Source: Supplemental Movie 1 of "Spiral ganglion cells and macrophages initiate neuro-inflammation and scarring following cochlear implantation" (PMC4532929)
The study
The authors model the trauma of inserting a cochlear implant electrode by pushing a monofilament into cochleae of 3-4 day old rats, then culture the organ of Corti with lateral wall tissues. They add leukocytes and compare undamaged, injured, and injured plus dexamethasone explants.

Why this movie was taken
By its file name and caption it is the undamaged, untreated control; no label in the frames confirms the condition. Monocyte-enriched leukocytes from rat spleen, labelled with QTracker 655 (presumably the red signal), are on or around the explant (presumably the grey image). Single panel, 20x confocal. TrackMate overlay: magenta circles mark detected cells; lines are their tracks, coloured by speed from dark blue (slow) to red (fast, 3.2 µm/s). The first frame shows no overlay. Stated timing is one image every 15 s for 20 min, but the file has 41 frames, so the frame interval is uncertain. Scale bar 100 µm. The frames do not label which part of the explant is which.

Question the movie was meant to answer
How do leukocytes move, and how do they interact with each other and with the tissue, when the cochlear explant has not been injured?

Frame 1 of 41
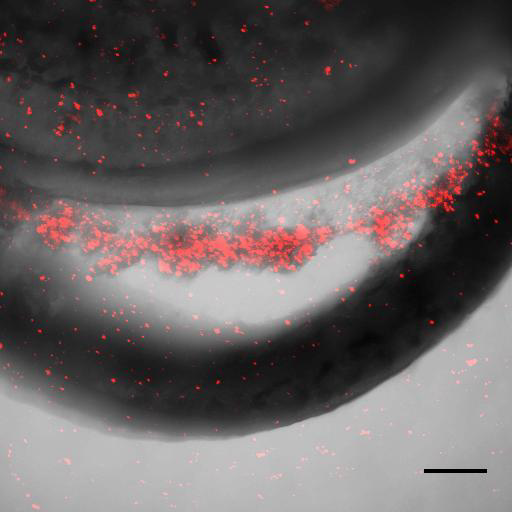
The system is a neonatal rat cochlear explant, organ of Corti kept with its lateral wall, sharing a dish with spleen leukocytes enriched for monocytes. In the living cochlea, resident macrophages and monocytes arriving from the blood survey the tissue; after damage, cytokines, chemokines and molecules from dying cells recruit more of them and strengthen their adhesion. This explant has no circulation, so the added cells can only settle, drift or crawl in from the medium. By its file name it is the uninjured control, which should show how leukocytes move and cluster without insertion trauma, although dissection itself cuts tissue and may release some damage signals.

QTracker-labelled leukocytes are already very unevenly spread. Most are packed into a band several hundred micrometres long on the thin, translucent tissue between two thick, curved masses, piled along its ragged margin beside a clear gap. Within the band they merge into clumps, while cells over the thick tissue and in the surrounding medium are mostly single or in small groups. The outer mass may be lateral wall, but nothing confirms this. The clumping could reflect adhesion to each other or to exposed matrix, attraction, or simple settling into a hollow; one frame cannot separate these, and shows no motion yet.

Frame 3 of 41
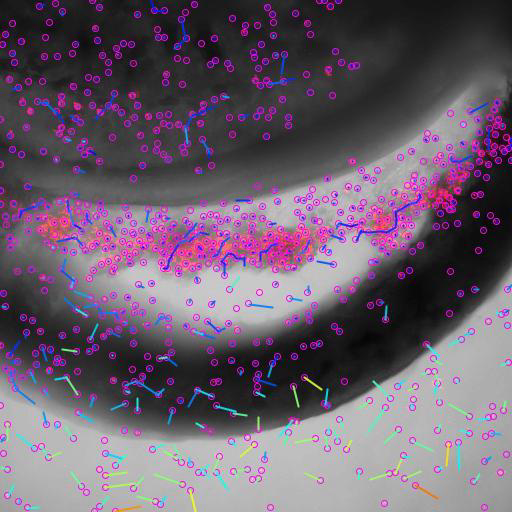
The leukocytes behave differently depending on what they touch. In the packed band on the thin tissue most stay put, with point-like or slow tracks, and the band keeps its outline. This favours cells held by adhesion or crowding over a loose pile shifting with the medium, though it does not show what first gathered them. Over the thick inner mass most are also slow. The outer mass carries a mixture, with many cells keeping their places and others shifting. In the open medium almost no cell is found again where it was, and the fastest links reach roughly 40 µm between frames.

At 15 s per frame that is more than 2 µm/s, well beyond crawling (about 0.35 µm/s for freely migrating human neutrophils [PMC6177179]), so the fast cells are probably unattached and carried by fluid. The links point in mixed directions, but crowded, similar cells moving this far are easily joined wrongly, so a common current is not excluded. The branched chains within the band likewise probably connect neighbours rather than trace migration. No coordinated recruitment toward the tissue is visible over these few frames.

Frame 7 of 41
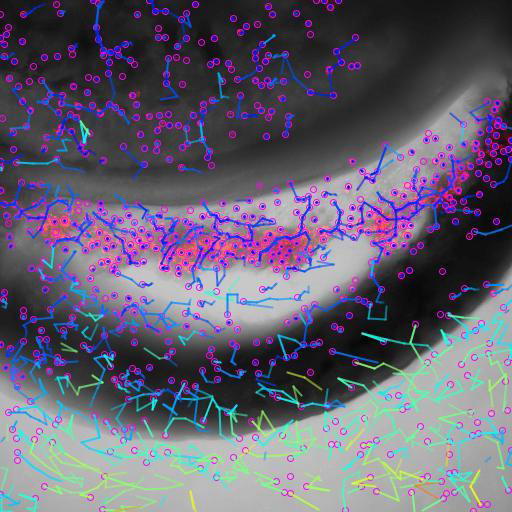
The tissue appears to set how freely each leukocyte moves, and that pattern now shows as a gradient. Leukocytes packed on the thin tissue still have mostly point-like tracks, and the band keeps its outline. Those over the inner mass are also mostly slow, with a few quicker links. Over the outer mass, track speed rises toward the free edge and is highest in the medium. Firm contact probably holds the band, while cells farther out are loosely attached or suspended; weaker fluid motion close to the explant would slow the unattached ones in the same order.

Many tracks in the medium zigzag or reverse between frames, but individual cells that can be followed for several frames nearly all go the same way, along the explant away from the end where the band climbs onto the outer mass, mostly at 1-3 µm/s. That fits one steady current, with many zigzags made by links between different cells, and it is too fast for chemotactic crawling. Leukocytes in the gap make mostly short, slow steps, and I see none clearly crossing to join the band. The denser web of lines is accumulated track history, so it is no evidence of activation or recruitment.

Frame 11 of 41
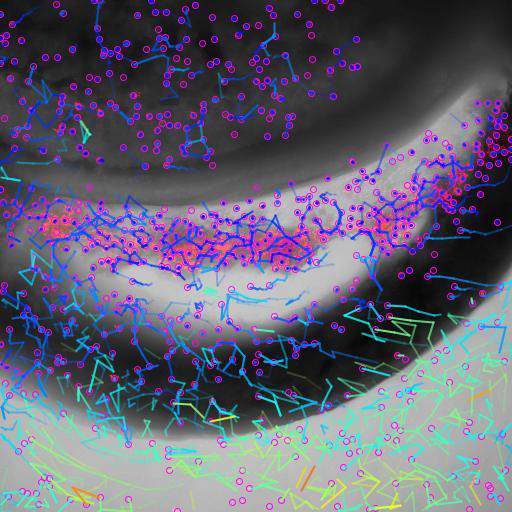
The leukocytes touching tissue are mostly not travelling, and cell positions now show this better than track colour. Over the inner mass, many individual cells sit within a fraction of a cell diameter of where they were four frames, or one minute, ago. Crawling leukocytes in other tissues would probably have moved about one cell diameter or more in that time. Lasting hold on the same spots favours attachment, or firm settling, over merely slower fluid near the surface.

This revises my reading of the "quicker links" there: several probably jump between stationary neighbours, as in the square track whose corners lie on near-fixed cells. The slow chains along the band's gap-side margin, and the ring around a rounded feature in the thin tissue, may arise the same way.

In the medium and near the outer free edge, suspended cells keep streaming along the explant in the shared direction. One brightly labelled leukocyte behaves differently: it came in over the outer mass's free edge and, by frames 10-11, has stopped there while others pass, a probable first contact with tissue. The band neither spreads nor visibly gains cells, so I see no organised recruitment.

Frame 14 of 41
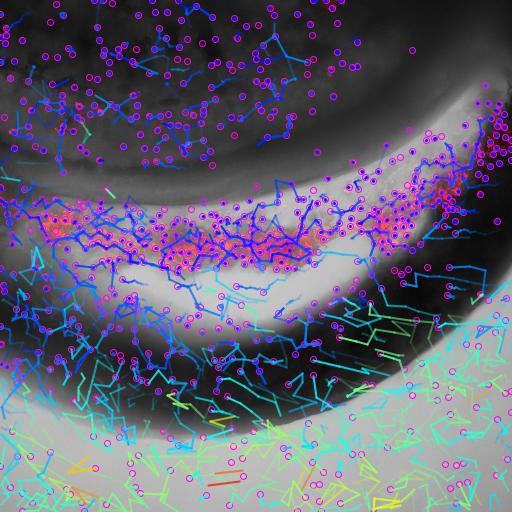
The leukocytes over the outer mass visibly share a drift. Near the free edge, beside the open medium, neighbouring tracks run nearly parallel, and most current positions lie at their downstream ends, inward toward the gap and along the explant. This is the heading suspended cells have kept from early on. One cell crosses much of the outer mass in a nearly straight line and reaches its gap-side lip at about 2 µm/s. Chemotaxis could align the cells too, yet these steps are several times faster than leukocyte crawling reported elsewhere, so transport by the medium is more likely.

A slower movement appears where the band climbs onto the outer mass. A leukocyte lying off the cluster there has closed on it by about 13 µm over the last minute, roughly 0.2 µm/s, which is within crawling range. Because it moves downstream, crawling and dragging along the surface cannot yet be separated.

One track appears to cross the gap from the outer mass to the band's ragged margin, but lasting attachment is not shown. Leukocytes in the band and over the inner mass hold their places. The ring and square tracks have gone while cells remain there, supporting links between stationary neighbours. No collective recruitment is evident.

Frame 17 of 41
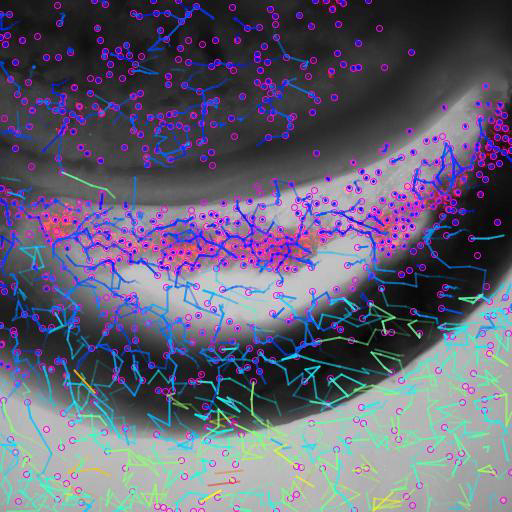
The leukocytes still fall into two groups: those held by tissue and those being moved. Over the inner mass, isolated cells remain almost exactly where they were three frames ago, and the band neither spreads nor thickens, so firm contact is still the best explanation. A new loop of track there again joins near-fixed neighbours.

Over the outer mass, many drawn paths are zigzags and hairpins, yet the cells that can be followed keep the shared heading, so wrong links are more likely than a change in flow. One large, brightly labelled leukocyte comes in from the medium toward the free edge at roughly 1-2 µm/s, still freely carried.

A quick track running from the band's inner margin over the rim of the inner mass follows a real, faint cell, moving about 1.5 µm/s on a smooth path, and a second cell now starts along the same route. They may have come loose from the band or be suspended cells passing over it; their speed points to the current. The earlier path across the gap has mostly faded, but a cell about 10 µm off the ragged margin has kept its place over this interval, which may be capture or shelter.

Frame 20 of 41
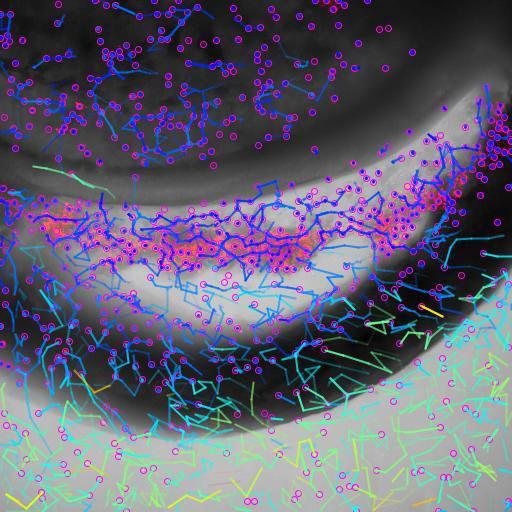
The tissue now catches hold of a passing leukocyte. The large, brightly labelled cell that was being carried in from the medium reaches the outer mass's free edge and slows, from about 1.7 µm/s in open fluid to well under 1 µm/s over the tissue. Neighbours continue past it, so braking by surface contact is likely, though slower fluid close to the explant may contribute.

Leukocytes on the inner mass and in the band are still held, with most positions nearly unchanged and the band no wider. The longer chains now tracing the band follow crowded, near-fixed cells, so they probably join neighbours.

Elsewhere near the free edge a cell moves in a nearly straight line over three intervals, along the edge and slightly inward, above known crawling speeds, so flow probably carries it. By contrast, the fastest link there goes out and straight back to its starting point, which suggests mislinking.

A track through the gap ends near the band's ragged margin, where I cannot yet confirm a settled cell. The second cell on the route over the inner mass's rim keeps moving smoothly, so this displacement is real. Contact-dependent retention still fits; collective recruitment does not.

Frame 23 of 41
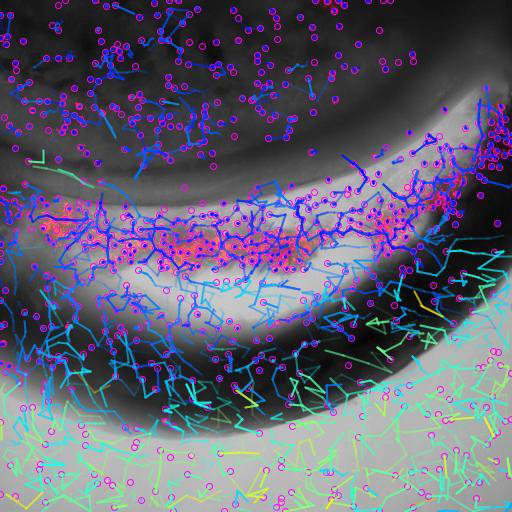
The leukocytes remain split between a held population and a moving one, and the newly braked cell shows a state between them. It now creeps over the outer mass at about 0.2-0.3 µm/s, within crawling range but in the direction of the current, so it may be rolling or dragged along with weak adhesion. The cell that stopped earlier nearer the gap's far end has started moving again at a similar speed.

Leukocytes over the inner mass and in the band keep nearly the same positions while the lines joining them are redrawn, as expected if the tracker relinks stationary neighbours. At the inner mass's far side, away from the band, a group of leukocytes is becoming brighter in place without cells travelling in from the side. Slow settling, or the surface coming into focus, fits better than migration.

Along the inner mass's rim beside the band, several leukocytes now pass one after another on nearly the same smooth path, at about 1-1.5 µm/s, so the current also runs over this tissue. The tracker's hairpins and empty track ends over the outer mass are probably wrong links. The band does not visibly spread, and I see no collective recruitment.

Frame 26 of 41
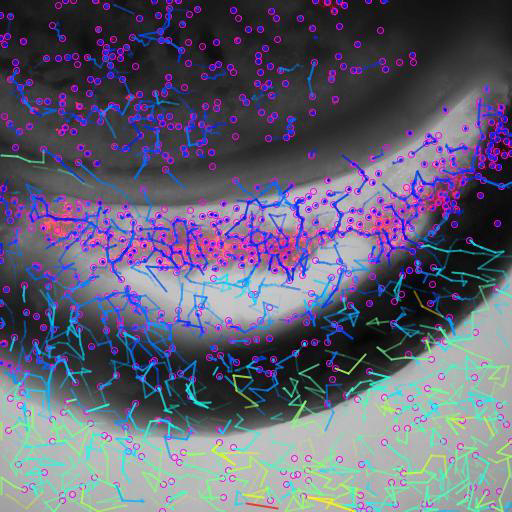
The leukocytes' split between held and moving cells does not follow the two tissue masses exactly. On the outer mass, several cells near its gap-side lip, including a neighbouring pair, keep almost the same places throughout this interval, while cells toward the free edge keep changing position. Retention probably depends on local contact, or on shelter from moving fluid.

The band also gains a contact. Where it climbs onto the outer mass, the leukocyte that has been approaching for several minutes, by some 30 µm at about 0.1 µm/s, now touches the cluster's edge. That speed suits crawling, but the approach is downstream, so slow dragging remains possible.

Along the inner mass's lower margin, two leukocytes move quickly out of the field, leaving their former positions empty, and another follows on the same route. Their smooth, shared path is too fast for ordinary crawling and heads away from the band, so the current probably carries them.

The fastest link is a lone step in the medium, so suspension or mislinking is likely. The band otherwise keeps its outline, and one arrival is not collective recruitment.

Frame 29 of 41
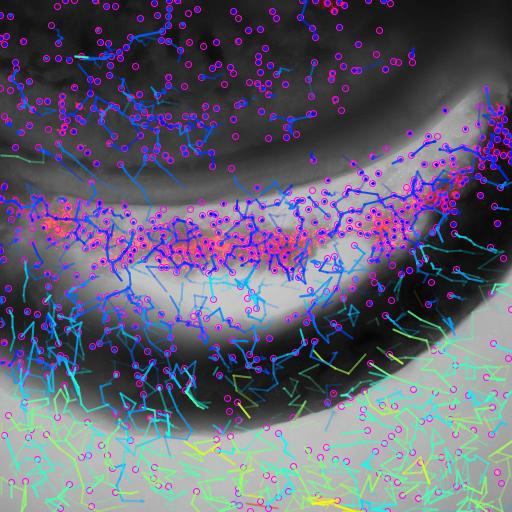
Leukocytes near the free edge of the outer mass, beside the open medium, are still being carried inward and along the explant. Several neighbouring tracks run almost parallel from the medium toward the gap, with cells at their leading ends, and new ones appear beside them as older ones stop, some with no cell at the tip where the tracker has probably lost the cell. The heading is the one suspended cells have kept throughout, which favours a persistent current over intermittent flow. Shared direction and speeds above usual crawling also favour flow, although an attractant is not excluded.

Two brightly labelled leukocytes on the outer mass move the same way about ten times more slowly, at roughly 0.2-0.3 µm/s, while other bright cells close by do not move. Intermittent adhesion during dragging or rolling would do this, as would crawling guided by flow.

In the gap, one leukocyte remains within about 10 µm of the band's ragged margin, with only short steps, so it may be touching tissue or sheltered. Inner-mass and band leukocytes mostly hold position, and the band does not visibly widen. Some inward delivery looks real, without evident collective recruitment.

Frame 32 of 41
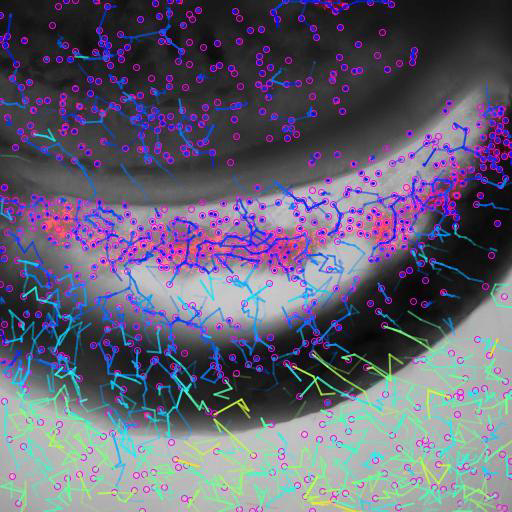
A leukocyte now separates from the band where it climbs onto the outer mass. It emerges from the cluster's edge and lies just clear of it by frame 31, moving only a few micrometres per frame. Its direction is across the current, not with it, so crawling is more likely than being washed off, though the movement is still short.

Most leukocytes that enter the gap pass through, as suspended cells would. One nevertheless stays about 10 µm off the ragged margin over this interval, so brief residence beside the band does occur; capture is not proven. The track that goes out into the gap and back toward the outer mass's lip probably joins different cells.

One slow track leads out of the band to a cell just off its ragged margin, but it extends a chain through crowded, near-fixed cells, so a false link is more likely.

Near the outer free edge, long, nearly parallel tracks persist, and the hairpins among them are probably wrong links. The large bright leukocyte there is creeping more slowly than the current by about an order of magnitude. Leukocytes on the inner mass and in the band mostly hold their places, with no visible net recruitment.

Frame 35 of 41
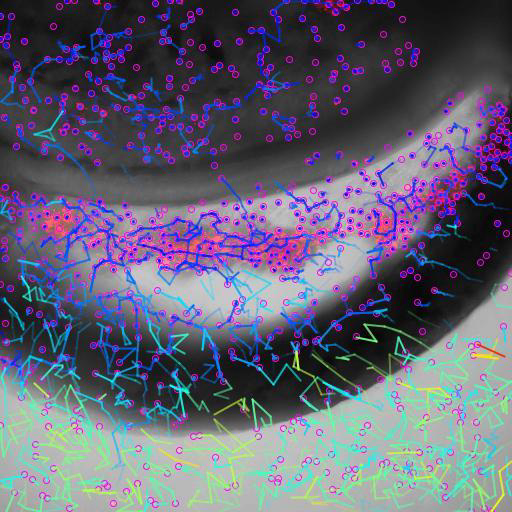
The large bright leukocyte near the outer mass's free edge is coming to a stop. Its creep has fallen to about 0.1 µm/s, while suspended cells around it still travel inward and along the explant. Progressive slowing in moving fluid suggests that its adhesion is strengthening, although better shelter is possible.

The leukocyte that left the band's end on the outer mass is now about 15-20 µm from the cluster, having moved slowly across the current. That behaviour is the best sign of active crawling so far.

Some leukocytes just off the band's ragged margin are also lingering. One near the middle of that margin, and others farther along it, are found within about a cell diameter of the same places over most of this interval, with short, slow tracks. They are probably touching tissue or resting in sheltered fluid; exchange with neighbours is possible.

The fastest link, in the medium, far exceeds crawling, and a few links run against the current, too few to separate from wrong links. A late single step from the band to the inner mass's rim is an unconfirmed departure. Elsewhere band and inner-mass cells mostly hold, without collective recruitment.

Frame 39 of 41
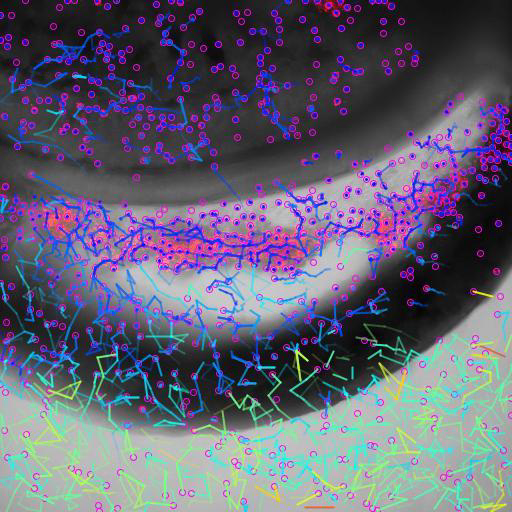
The leukocytes show both firm hold and slow independent movement. Close to the outer mass's free edge, the large bright cell that came in from the medium now shifts less than about 4 µm in a minute, little more than the tissue's own slow creep, while neighbours stream past. Flow would be expected to move that cell too, so adhesion is likely: a suspended cell has been slowed and arrested. The sharp turns drawn beside it are probably links between different passing cells.

The leukocyte that left the band's end on the outer mass reaches its farthest point, about 20 µm out, at frames 36-37 and then turns back toward the cluster. Reversing at about 0.1 µm/s, in fluid that keeps one heading, is hard to explain by drift, so it is probably crawling.

Near the middle of the band's ragged margin, the lingering position remains occupied, and a second cell appears beside it for about three frames. This may be slow capture or shelter. The pair farther along is no longer clear at its former spots.

The departure toward the inner mass I left open at frame 35 now looks false, because its track has been extended to a cell already there. Collective recruitment is still not evident.

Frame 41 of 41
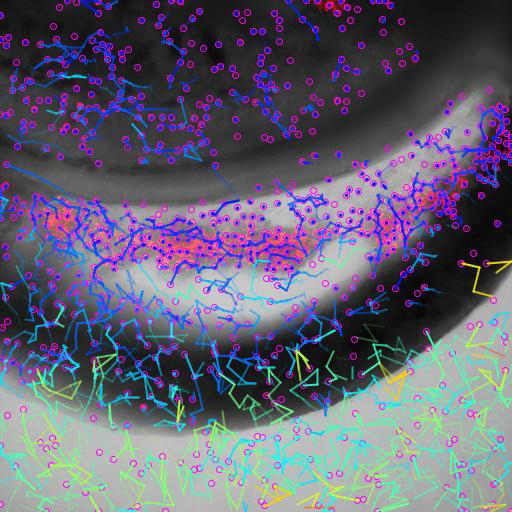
The leukocytes end the movie much as they began: contact holds most of those on the inner mass and in the band, and many on the outer mass, while unattached cells stream past. The large bright cell near the outer mass's free edge still has not moved, which strengthens the case that it was caught there. Along that edge, in a sparse area, another cell comes in from the medium in nearly straight steps of about 2 µm/s; the sharp turns in its drawn track are probably wrong links.

At the band's end on the outer mass, the leukocyte that had moved out is back almost in contact with the cluster. An excursion of about 20 µm out and back over some two and a half minutes is the clearest sign of active crawling, and of a cell re-meeting the others.

One isolated leukocyte moves almost straight along the inner mass's lower rim, away from the band, at about 1.4 µm/s, on the path taken by earlier cells, so the current carries it. The lingering position off the band's ragged margin stays occupied.

The band keeps its outline. The bright group on the inner mass's far side is denser than at the start, having brightened in place. This presumed control shows local retention and a few single arrivals, without evident collective recruitment; what first gathered the band remains unknown.

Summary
Spleen leukocytes added to this cochlear explant behave according to local contact. At frame 1 most are already packed into a band on the thin tissue between the two thick masses, so the movie does not show the gathering. From frames 1 to 41 (10 min at 15 s per frame) most leukocytes in the band and on the inner mass, and about half of those seen on the outer mass, hold their places, probably by adhesion or firm settling; they creep only about 1 µm/min, largely with the slowly shifting tissue. Unattached cells stream in one persistent direction along the explant and inward over the outer mass, at about 2 µm/s in the medium and slower near tissue. Most zigzags drawn by the tracker are probably links between different cells. One bright cell carried in from the medium slows at the outer mass's free edge from frame 17 and is arrested by about 35-41. At the band's end on the outer mass, one leukocyte joins the cluster by frame 26, and another leaves at about 31 and returns by 41. The band keeps its outline.

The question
The movie answers partly. Without insertion injury, leukocytes on tissue are mostly stationary, and fast movement is passive transport: shared direction and speeds several times above neutrophil crawling (about 0.35 µm/s [PMC6177179]). A similar heading appears in the raw series of the dexamethasone group and, more weakly, of the injured group, so the drift probably comes from the dish, not from a cue in this explant. Interaction with tissue is shown by cells that slow, pause or stop on the outer mass while others pass, and by cells lingering about 10 µm off the band's ragged margin. Interaction between leukocytes is suggested by the single arrival and the out-and-back excursion at about 0.1 µm/s, the best evidence for active crawling. Contacts inside the band are unresolved. I saw no coordinated migration toward the explant. How injury or dexamethasone changes adhesion was not compared here.

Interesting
1. A leukocyte passes from free transport (about 1.7 µm/s) through creeping (0.2-0.3 µm/s, frames 20-32) to arrest (35-41), and another creeps about 120 µm across the outer mass with a pause at frames 10-17. This could be rolling or dragging with adhesion that sometimes strengthens, or crawling along the flow. Confidence in the motion is high, in the mechanism low. Test: stop the flow, block integrins or selectin ligands, and compare with beads and dead cells.

2. Leukocytes on the far side of the inner mass and on its flank appear during the movie by brightening in place over minutes; detected cells on the inner mass rise by roughly 40%. The tissue also becomes sharper, so settling into focus or a focus shift is more likely than recruitment. Confidence is moderate. Test: z-stacks over time with fixed beads on the tissue.

3. The band follows the thin tissue's ragged margin, perhaps because dissection exposed matrix or released signals there, or because the current and settling collect cells there. Confidence in the pattern is high, in the cause low. Test: image from the moment of adding cells, rotate the explant relative to the current, and stain laminin and ICAM-1.

